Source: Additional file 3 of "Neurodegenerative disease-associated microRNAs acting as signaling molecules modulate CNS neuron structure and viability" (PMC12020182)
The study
The authors apply synthetic microRNAs linked to Alzheimer's disease to the outside of cultured mouse and human cortical neurons, and inject them into the cerebrospinal fluid of mice, to test whether they act as signalling molecules, including through the RNA-sensing receptors TLR7 and TLR8.

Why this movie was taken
It is one of a set of live recordings of primary cortical neurons from C57BL/6 (wild-type) mouse embryos, about 4 days in culture. Alexa488-labelled miR-92a-1-5p (10 µg/mL; green) and pHrodo Red Dextran (20 µg/mL; red, used as an endosome marker) were added together without a transfection reagent. Hoechst marks nuclei (blue). Other recordings used another miRNA or the unconjugated dye. Single panel; spinning disk confocal, 100X objective, stacks with 0.5 µm steps, 37 °C, one frame every 2 min for 4 h. The printed clock reads 00:00 to 04:00 (h:min). No scale bar; how the stacks were displayed is not stated.

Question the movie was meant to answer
Where are the green and red signals over the 4 h, how do they relate to each other, and does either change with time?

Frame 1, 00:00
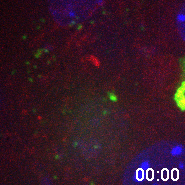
These are cortical neurons from mouse embryos, still building their neurites after about four days in culture. Parts of three nuclei are in view, with the Hoechst-dense chromocentres typical of mouse heterochromatin. Neurons continually internalise membrane and fluid, and endosomes acidify as they mature toward lysosomes. Cortical neurons are reported to take up uncomplexed miRNA (PMC12849500), and TLR7 is known to sense RNA inside such compartments, so extracellular miR-92a-1-5p would probably have to enter them to reach it. Dextran reports this route: it enters with fluid, and pHrodo brightens as pH falls. Alexa488 is largely pH-insensitive, so it marks the miRNA, or its freed dye, whether at the surface or inside.

At clock zero, miRNA signal is already in roughly thirty small, mostly faint puncta outside the clearest nuclear areas, plus one brighter cluster between cells. The study's dye-only recording shows no such puncta, so autofluorescence or dye alone is an unlikely source, if display settings match. They could be surface-bound or newly internalised; the delay since addition is not given. A broad miRNA glow, faintly Hoechst-positive, lies between the cells, probably from material above or below focus. Dextran is mostly weak haze, with a curved structure and a few spots that probably are acidic compartments. Most miRNA puncta lack a clear dextran partner, so shared endosomal cargo is not yet evident. The exception is a large, ring-like body at the field's edge, strong in both signals. Its size suggests debris, a dying cell or an aggregate rather than an ordinary endosome.

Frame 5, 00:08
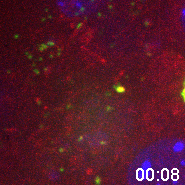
The clearest change is dextran building up in the bright miRNA cluster between the cells. Almost pure miRNA at clock zero, the cluster gains dextran frame by frame, mostly during the first four minutes and at one end, while its fainter tail stays miRNA-rich. That fits a compartment holding both cargoes that is acidifying or receiving more dextran. pHrodo alone cannot separate these, and dextran sticking to a surface aggregate remains possible.

The curved dextran structure compacts, then by 00:08 is replaced by a thin line with a small spot at its end. It may be an endosome tubulating or leaving focus.

Diffuse dextran signal also rises, even over the nuclei, so this haze cannot be read as endosomal uptake. A few small miRNA puncta now carry some dextran signal, partly perhaps from that haze. Most keep their neighbours as the cells shift together, though one or two move independently. The miRNA shows no clear nuclear accumulation.

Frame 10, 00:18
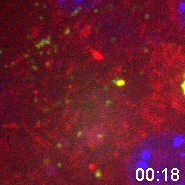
The dextran-containing compartments are becoming more distinct, and the brightest new one carries no evident miR-92a. The thin line with its terminal spot is replaced by 00:10 by a compact dextran body, which brightens over the next few frames, elongates and keeps a tapering tail. This could be endosomes merging, acidifying or coming into focus, so the earlier line was probably a passing state of this structure rather than its departure. Near the lower nucleus, a dextran spot brightens beside a miRNA punctum without the two merging, which suggests separate compartments.

Some miRNA is in larger, mobile clumps. A loose miRNA body about three times a punctum's width appears beside the upper-left puncta at 00:12, two lie elsewhere among them at 00:14, and all are gone by 00:16. Such brief visits suggest aggregates drifting in the medium rather than neuronal carriers.

The mixed cluster keeps its dextran-rich end and miRNA-rich tail, so its early change has largely levelled off. Diffuse dextran rises further, now mottled and stronger beside the lower nucleus than over it. That points to a cell-associated component, perhaps many unresolved endosomes. Most small miRNA puncta hold their arrangement. One appears to step away from the upper nucleus between 00:10 and 00:16, possibly by motor transport, though two-minute sampling leaves its identity uncertain.

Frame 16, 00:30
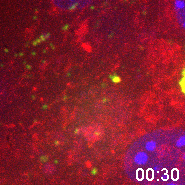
The lower nucleus appears to turn inside its cell. Between 00:22 and 00:24 its left chromocentres shift upward and the right one outward, while its outline and neighbouring puncta move little. Partial rotation by cytoskeletal motors, known in other cells, would explain this, though a focal shift could contribute.

The miR-92a-free dextran body also moves, mainly between 00:24 and 00:26, farther than the shared drift and toward a brightening dextran-rich patch. Its taper shortens into a compact, lobed form, consistent with a transported or remodelling endosome. It has not clearly fused with the patch.

Diffuse dextran signal keeps rising, now including a Hoechst-poor patch between the chromocentres. This could be a nucleolus, but at neutral pH pHrodo should be dim, so out-of-plane or nonspecific signal is possible and nuclear entry is unproven. The miRNA puncta show no matching rise; the mixed cluster keeps its miRNA-rich side, and the adjacent pair near the lower nucleus stays separate.

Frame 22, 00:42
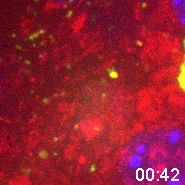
The lower neuron's nucleus is rocking rather than turning steadily. Its chromocentres swing one way by 00:34, partly back at 00:36, then forward again through 00:42, opposite to the turn noted earlier. Alternating pulls from cytoskeletal motors probably cause this, with some focal contribution possible.

The miR-92a-free dextran body shrinks toward the neighbouring dextran-rich patch at 00:32 and is gone as a separate body at 00:34. It may have fused, remodelled or left focus; the patch shows no clear burst of signal that would confirm fusion. Near the lower nucleus, the dextran spot and the miRNA punctum move farther apart, strengthening the case for separate compartments.

By 00:42, a compact punctum with both signals stands out near the large bright body, where only a faint one was visible. It could be shared endosomal cargo, but a single frame cannot exclude movement into focus.

Diffuse dextran keeps rising, including in Hoechst-poor areas of the nucleus, still without matching miRNA accumulation.

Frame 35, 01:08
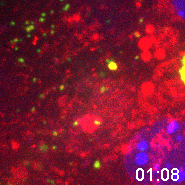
Dextran is gathering into large, round compartments beside the big edge body. One lower body is already filled by about 00:48; the mottled patch above condenses from about 00:54 and by 01:08 holds several filled bodies about as wide as chromocentres. They carry no evident miR-92a. Probably they are late endosomes, lysosomes or macropinosomes growing by fusion and acidifying.

A change in depth probably adds to this, because unrelated structures sharpen together. The dextran haze thins, reversing its earlier rise, and the broad miRNA glow between the cells loses nearly half its signal from 00:58 to 01:08. Over those minutes the miRNA puncta and the mixed cluster brighten, the cluster's miRNA by about 40%, which therefore does not prove greater uptake. The lower nucleus keeps its Hoechst signal, so the shift is small, or material lying over the cells has drifted away.

In the upper left, the miRNA row breaks into a clump and separate puncta by 01:08, so these were probably distinct carriers. The central dextran body sharpens, flanked by two miRNA puncta at its margin. The mixed punctum first noted at 00:42 persists, favouring genuine association. In the lower nucleus, the left chromocentre pair swings upright, continuing its rocking. Dextran signal persists in Hoechst-poor patches as the haze falls, so overlying haze alone explains it less well.

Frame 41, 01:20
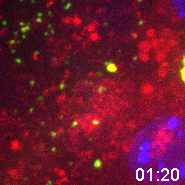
The large dextran-filled compartments beside the edge body lose signal, reversing their recent growth. They fade mainly between 01:12 and 01:16, leaving smaller, mottled bodies, and the central dextran body dims too. Possible causes are rising luminal pH, fission or loss of cargo, or movement out of focus. Bleaching alone is unlikely, because dextran spots farther up the field become more distinct over the same minutes.

The miR-92a puncta do not fade with them. The two flanking the central body stay bright and still carry dextran, so they probably are separate carriers rather than parts of its lumen. In the upper left, a small dextran compartment ends up against a miRNA punctum without clearly merging.

In the lower nucleus, dextran signal clears from the right chromocentre but persists in the Hoechst-poor area between chromocentres, further weakening haze as its sole source. A faint, possibly miRNA, spot stays beside the left chromocentre pair; it could lie above or below the nucleus.

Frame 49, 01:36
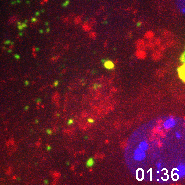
The large dextran-filled compartments beside the edge body now behave individually. From about 01:30 the upper group brightens, partly reversing its earlier dimming, while two bodies below fade almost completely. Opposite changes among neighbours argue against uniform bleaching; local pH changes, cargo loss or movement through the focal depth could each explain them.

The small miR-92a puncta largely hold their arrangement and brightness as the field drifts. The dextran body between the two central ones disperses into faint mottling, yet both stay bright and still carry dextran, further supporting separate carriers.

In the lower nucleus, the dextran patch resolves into a lobed, granular cluster, with a distinct spot at its lower end from about 01:28. That suggests clustered endosomes above, below or in a fold of the nucleus, weakening my nucleolus suggestion, though intranuclear signal is not excluded. The faint, possibly miRNA, spot at the chromocentre pair fades, so it gives no evidence of nuclear accumulation.

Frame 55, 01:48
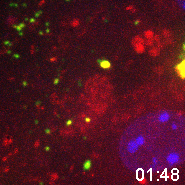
The imaged depth is shifting, and the dextran cluster over the lower nucleus leaves with it or disperses. Between 01:36 and 01:48 the lower and upper-right nuclei both lose roughly a third of their Hoechst signal, the left chromocentre pair begins to dim, and a large chromocentre slides in from the far side. Hoechst holds steady over these minutes in the study's dye-only recording, so axial drift or shared cell movement is more likely than bleaching.

The dextran cluster is still granular at 01:40, fades in place between the chromocentres from 01:42, and is nearly gone by 01:46, leaving an area like the surrounding nucleoplasm. Because the nucleus changes depth in the same minutes, this loss alone cannot separate endosomes from a nucleolar store. In the dye-only recording, however, a similar dextran patch slides across the chromocentres while the nucleus stays in focus, which favours endosomes above, below or in a fold of the nucleus.

Farther up the field, a chain of dextran bodies gives way to one compact spot, by clustering, fusion or loss of some members. The large compartments beside the edge body stay filled and separate. Between the cells, diffuse dextran settles into a smooth, Hoechst-negative oval, possibly a section through a process. Most miR-92a puncta hold their arrangement, with no visible nuclear accumulation.

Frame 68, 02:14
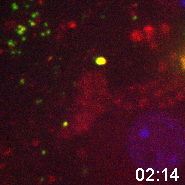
The sample keeps shifting through the optical section, because Hoechst, miR-92a and dextran features change together. The upper-right nucleus has already faded, so more than the lower neuron is involved. In the lower nucleus, one of the paired left chromocentres fades by 01:56, the lower right one weakens by 02:14, and the nuclear profile narrows, as in a section nearer its top or bottom. The bright edge body also dims and recedes after 02:00. Axial drift or shared cell movement could do this; chromatin loss is unlikely.

Two miR-92a puncta vanish nearby. A larger one beside the nucleus shrinks from 01:56 and is almost gone by 02:14, most simply by leaving focus. The right member of the central pair behaves differently: its miRNA falls by about 60% from 01:48 to 01:58 while its dextran drops far less, before both go by about 02:06. miRNA breakdown with loss of freed dye, or Alexa488 bleaching, would fit that order, as would channels focused at slightly different depths. The upper-left puncta and mixed cluster stay bright, so miRNA is not being lost generally.

The large dextran bodies shrink and separate, but shifting depth weakens any reading of this as changing acidity. From about 02:10, haze above the lower nucleus begins to break into small round dextran bodies. The diffuse dextran oval lengthens into a band, supporting a process or cell lobe. Nuclear miRNA accumulation remains absent.

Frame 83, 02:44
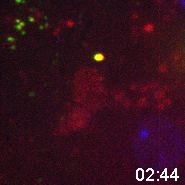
The lower neuron keeps passing out of the imaged depth: its nuclear profile narrows and dims, the right-hand chromocentre fades, and only the left one stays bright. The edge body fades in both signals too, supporting a depth change over selective miRNA or pH loss.

Depth also reveals compartments. Diffuse dextran above the nucleus resolves into a row of round bodies, clearest after 02:34, with no evident miR-92a, probably perinuclear endosomes or lysosomes. Meanwhile, two of the three large dextran bodies near the edge fade by about 02:34, leaving the middle one compact and bright. Loss of acidity or cargo remains possible for those.

The remaining central punctum loses miRNA and dextran steadily and is almost gone by 02:44, as are several puncta farther down. Leaving focus is the simplest reading, though bleaching or breakdown could add. The mixed cluster keeps both signals but loses most of its faint miRNA tail. The upper-left puncta persist, somewhat dimmer, with no visible nuclear miRNA accumulation.

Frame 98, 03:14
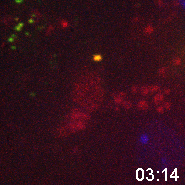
The mixed cluster between the cells is losing miR-92a signal faster than dextran. It shrinks from about 02:54, and its balance tips toward dextran, most clearly after 03:04. miRNA breakdown with escape of freed dye, Alexa488 bleaching, or partial departure of the miRNA-rich portion from focus could each explain this. Earlier saturation may also have hidden its true ratio. Most upper-left miRNA puncta remain miRNA-rich, though some dim, so a uniform Alexa488 loss is not the whole explanation.

The perinuclear dextran bodies become more distinct and largely keep their arrangement for half an hour, still without evident miR-92a. That persistence supports a stable endosome or lysosome population, with acidification or better focus possibly sharpening it. The lower nucleus keeps dimming as its remaining bright chromocentre shifts away from them, consistent with continued movement through the section. The compact dextran body near the upper edge of that area dims, while the diffuse band changes little. Nuclear miRNA accumulation remains absent.

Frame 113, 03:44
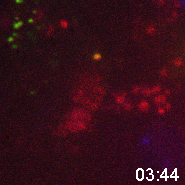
The perinuclear compartments hold their places and gain dextran signal modestly, most clearly the two lowest bodies, which look brighter and more compact from about 03:28. No body visibly fuses or travels away, and none gains evident miR-92a. A settled endosome or lysosome population that is acidifying or receiving dextran would fit. However, the last bright chromocentre keeps fading, so depth is probably still shifting and better focus could contribute.

The mixed cluster loses more than half of its miRNA signal and about 40% of its dextran, so its balance tips further toward dextran. The miRNA that remains is still centred on the dextran. Loss of both signals makes partial departure from focus more likely than before, though miRNA breakdown or dye loss could explain the faster miRNA fall. Uniform Alexa488 bleaching cannot, because the three brightest isolated puncta in the upper left stay within about a tenth of their brightness over the same half hour.

Several fainter upper-left puncta do fade, but the group keeps its loose arrangement, and the nearby dextran spot stays separate from it. After nearly four hours, the two cargoes remain largely in different compartments here, with no visible nuclear miRNA accumulation.

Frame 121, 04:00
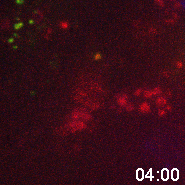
The perinuclear endosomes or lysosomes stay in place as the lower nucleus leaves the imaged depth. Its last bright chromocentre fades mainly after 03:46 and is lost in haze by 04:00, while the dextran bodies keep their arrangement and sharpen slightly. They show no clear fusion and still no evident miR-92a. Opposite trends in nucleus and bodies suggest the cell is shifting through focus, so the sharpening need not mean acidification.

The mixed cluster weakens in both signals, first by 03:48 and again after 03:54, losing about half its miRNA and 40% of its dextran. Joint loss favours partial departure from focus, although cargo loss with rising pH remains possible. General dye bleaching is unlikely, because the brightest upper-left miRNA puncta barely change; the dextran spot nearby is still separate.

Over four hours, most miR-92a here stays in discrete puncta outside the nuclei, while dextran labels a largely separate, more changeable set of compartments. Shared signal exists but is limited. Changing depth prevents the movie from showing whether uptake rose or miRNA was degraded, and the puncta are not proven internal.

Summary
Cultured cortical neurons probably take up dextran with fluid, and pHrodo brightens as compartments acidify. Added miR-92a must probably reach such compartments to meet TLR7. At 00:00 the miRNA is already in discrete puncta outside the nuclei, while dextran is mostly weak haze with few bright structures. The mixed cluster between the cells gains dextran within about 8 minutes, and larger miRNA clumps, probably drifting in the medium, pass at 00:12 to 00:14. Haze builds until about 00:42 to 00:50 and thins by 01:08, as dextran gathers into large round compartments without evident miR-92a, probably late endosomes, lysosomes or macropinosomes. A broad miRNA glow fades and puncta sharpen in the same minutes, so a depth change or clearing of overlying material probably contributes. Between 01:12 and 01:48 the large compartments brighten and fade individually. Both remaining nuclei dim together, mainly from 01:36, so the whole field probably shifts in depth; chromocentres and most puncta then disappear. A perinuclear row of dextran bodies emerges from about 02:10, stays in place and brightens to 04:00. Several upper-left miRNA puncta last throughout, while the mixed cluster fades, its miRNA ahead of its dextran.

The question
The movie answers this partly. Location is fairly clear: miR-92a lies mainly in puncta outside the nuclei, with no visible nuclear accumulation. The dye-only recording shows none of these puncta, so they probably depend on the miRNA. Dextran appears as haze, then as distinct, probably endosomal bodies (01:36, 04:00); similar bodies form in the dye-only recording, so they do not need miRNA. The two signals are largely separate, with limited sharing in the mixed cluster, a few puncta (01:36) and the edge body. Dextran haze rises and falls here but keeps rising in the dye-only recording, so its fall is not simply how the probe behaves. Detectable miRNA puncta go from about 30 at 00:00 to about 50 near 01:08 and under 10 by 03:30, but shifting depth and haze prevent reading this as uptake or loss. Whether the puncta are inside cells, and whether the RNA is intact, remains unanswered.

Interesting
1. Large dextran compartments carry no evident miR-92a (01:36, 04:00), and in two mixed structures miRNA fades before dextran (01:48 to 01:58, 02:54 to 03:44). The cargoes may enter or be sorted by different routes, or the miRNA may be degraded and its dye lost. I am fairly sure of the separation, unsure of the cause. Rab5, Rab7 and LAMP1 markers, macropinocytosis inhibition and dual-labelled miRNA would help.

2. Some miRNA puncta persist for hours (upper left, 01:20 to 04:00); the three brightest isolated ones keep their brightness to within about a fifth over the last 80 minutes, which argues against general Alexa488 bleaching. They could be stable compartments or surface-bound aggregates. Persistence is moderately certain, individual identity less so. Quenching external Alexa488, washing with RNase and adding a membrane dye would test this.

3. The lower nucleus rocks between about 00:22 and 00:42, and again by 01:08. Alternating motor pulls are possible, but focal movement makes this a low-confidence reading. Full three-dimensional chromocentre tracking, with dynein inhibition and untreated neurons, would test it and show whether the miRNA matters.

